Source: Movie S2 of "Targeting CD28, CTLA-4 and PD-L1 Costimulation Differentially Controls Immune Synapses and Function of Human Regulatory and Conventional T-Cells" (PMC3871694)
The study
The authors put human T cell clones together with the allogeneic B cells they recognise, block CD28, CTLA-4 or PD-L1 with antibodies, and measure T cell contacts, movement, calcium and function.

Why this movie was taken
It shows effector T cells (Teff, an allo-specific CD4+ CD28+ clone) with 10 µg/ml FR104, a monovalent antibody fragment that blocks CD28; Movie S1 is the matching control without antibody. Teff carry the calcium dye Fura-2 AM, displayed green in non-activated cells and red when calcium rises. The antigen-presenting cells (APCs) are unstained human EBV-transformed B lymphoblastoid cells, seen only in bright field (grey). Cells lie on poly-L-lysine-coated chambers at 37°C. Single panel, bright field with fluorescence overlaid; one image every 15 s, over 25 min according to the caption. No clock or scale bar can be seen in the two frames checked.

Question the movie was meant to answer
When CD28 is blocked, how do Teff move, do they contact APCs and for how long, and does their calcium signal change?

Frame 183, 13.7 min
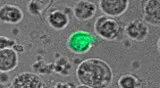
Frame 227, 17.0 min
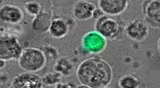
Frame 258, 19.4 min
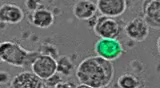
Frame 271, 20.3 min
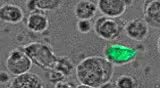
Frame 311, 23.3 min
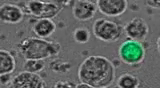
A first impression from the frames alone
Calcium-silent moving contact: the T cell orbits one APC and is handed to the next. In the frames, the Teff reaches the upper B cell near 14.8 min, lets go, and touches it again by about 16.5 min. It then slides from that cell's flank to its underside, apparently touches both B cells near 19.4 min, releases the upper one by 20.3 min and leaves the large one near 22 min. The outline stays round or tapered, with no broad interface and no visible calcium rise. Known work separates a stable synapse from a moving 'kinapse'. My inference is that CD28 blockade may spare touching and surface crawling but uncouple them from arrest and calcium, so contact time alone would hide the defect. B cell surfaces may also give traction that poly-L-lysine lacks. This is one cell, and weak recognition of these partners is an equal alternative.

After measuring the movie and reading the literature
Silent T cell squeezes between two B cells
With CD28 blocked, one T cell passed through a gap narrower than itself between two B cells, touching each in turn without a visible calcium signal; its track looks more like passing through than orbiting, and the authors already report contact without calcium.

A T cell that recognises a partner normally stops, flattens against it and raises its calcium. Here CD28 is blocked, and the first reader saw a Teff move round one B cell and then along another while staying green. This is one cell and one event; adhesion, recognition and the role of CD28 cannot be tested in it.

The sequence is in the pixels. After a brief tip approach at f195-f201 the Teff returns to the upper B cell near f217, shifts from flank to underside by f264, is close to both B cells at f255-f261, and is clear of the large one by f293. The surroundings do not drift. None of 104 Teff images shows red, whereas the same measure finds red in 40 of 102 images of control S1.

'Orbit' and 'hand-over' do not hold. The gap is about 18 px and the Teff about 22 px wide. Its track is close to a straight line (0.93 px rms) and its distance to the upper cell is not constant. A walker without adhesion, built from the cell's own earlier steps, spends as long in contact in about a third of runs and reproduces contact, sweep and both partners together in 5-9%. That test was designed after seeing the track and shows only that adhesion is not required.

Several measurements point the other way: shorter steps in contact (2.40 v 3.35 px), a slight curve along the large cell, a flattened-looking edge and the low joint probability. Weak adhesion is therefore plausible. Special traction from the B cells is not supported: the cell ran as fast away from them.

Calcium silence during this contact says little. At the paper's rate under FR104, 5.75 min would be silent 40% of the time.

One of five other movies clearly repeats silent sliding: a Teff with both CD28 and CTLA-4 blocked. The control Teff settles and flashes red. A Treg under CD28 blockade moves over two APCs while red, so movement and calcium can coexist in this system.

The paper already holds the main idea: shorter contacts, more movement and fewer calcium peaks under FR104, lower calcium even in the minority of prolonged contacts, and contacts without calcium once CTLA-4 is also blocked. Fixed cells touch without polarised CD3/PKC-theta, and active LFA-1 falls. Motile contacts are known. What is left is the geometry of one passage. Many cells, raw Fura-2 ratios, z-stacks and non-recognised B cells would be needed to go further.

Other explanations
1) True kinapse: adhesive crawling with signalling uncoupled by CD28 blockade (about 20%). For: flattening, shorter steps, curve along the large cell, low joint null probability, silent sliding in S3. Against: straight-line fit at the upper cell, non-adhesive null not excluded, no CD3, LFA-1 or actin image, one cell, no FR104 replicate. 2) Weak or absent recognition of these two B cells (about 12%). For: no calcium peak. Against: APCs are the clone's cognate line, and the authors say no contacts form with Raji cells (data not shown). No per-pair test. 3) Overlap in depth, not contact (about 6%). For: centres up to 5 px closer than the touching sum, no z-stack. Against: flat, bright, persistent shared edge. Calcium caution: at about 0.16 peaks/min under FR104, silence for 5.75 min has probability 0.40, and 0.13 at the control 0.36/min, so silence in this window cannot show uncoupling. Silence for 25 min has probability 0.018 at the FR104 rate (Poisson assumption), but is not specific to these contacts.

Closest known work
Nearest: PMC3871694 (source, opened): same cells and drug, already separates contact from calcium and arrest; lacks sliding geometry. PMC3509022 (opened): same group's abstract with the same kind of contact, motility and calcium numbers; no sliding. PMC5775504 (opened, passages): stable synapse v motile kinapse, with mode and duration of contact not tied; human CD4 T cells spend more time as kinapses. Differs: anti-CD3/ICAM1 surfaces, no B cells, no CD28 blockade. Not opened (openings only): PMC6743022 (kinapse- to synapse-like contacts by antigen level) and PMC6277866 (review of CTLA-4 and PD-1 in T cell motility). Left as new: only the geometry of one passage between two B cells under FR104.

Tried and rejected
Stage drift: landmark moves no more than 1 px. Total failure of the red measure: it finds red in S1, S4 and S5, but display range may differ between movies, so small rises in this one cannot be excluded. Per-frame ring fitting of the B cells was unstable, the upper centre hitting its search limit; fixed centres by eye were used in a check. B-cell traction that poly-L-lysine lacks: not supported, since contact steps were shorter, not longer, and the cell ran as fast away from these two cells. Five literature searches gave no report of Teff sliding between B cells under CD28 blockade; they match titles and abstracts only.

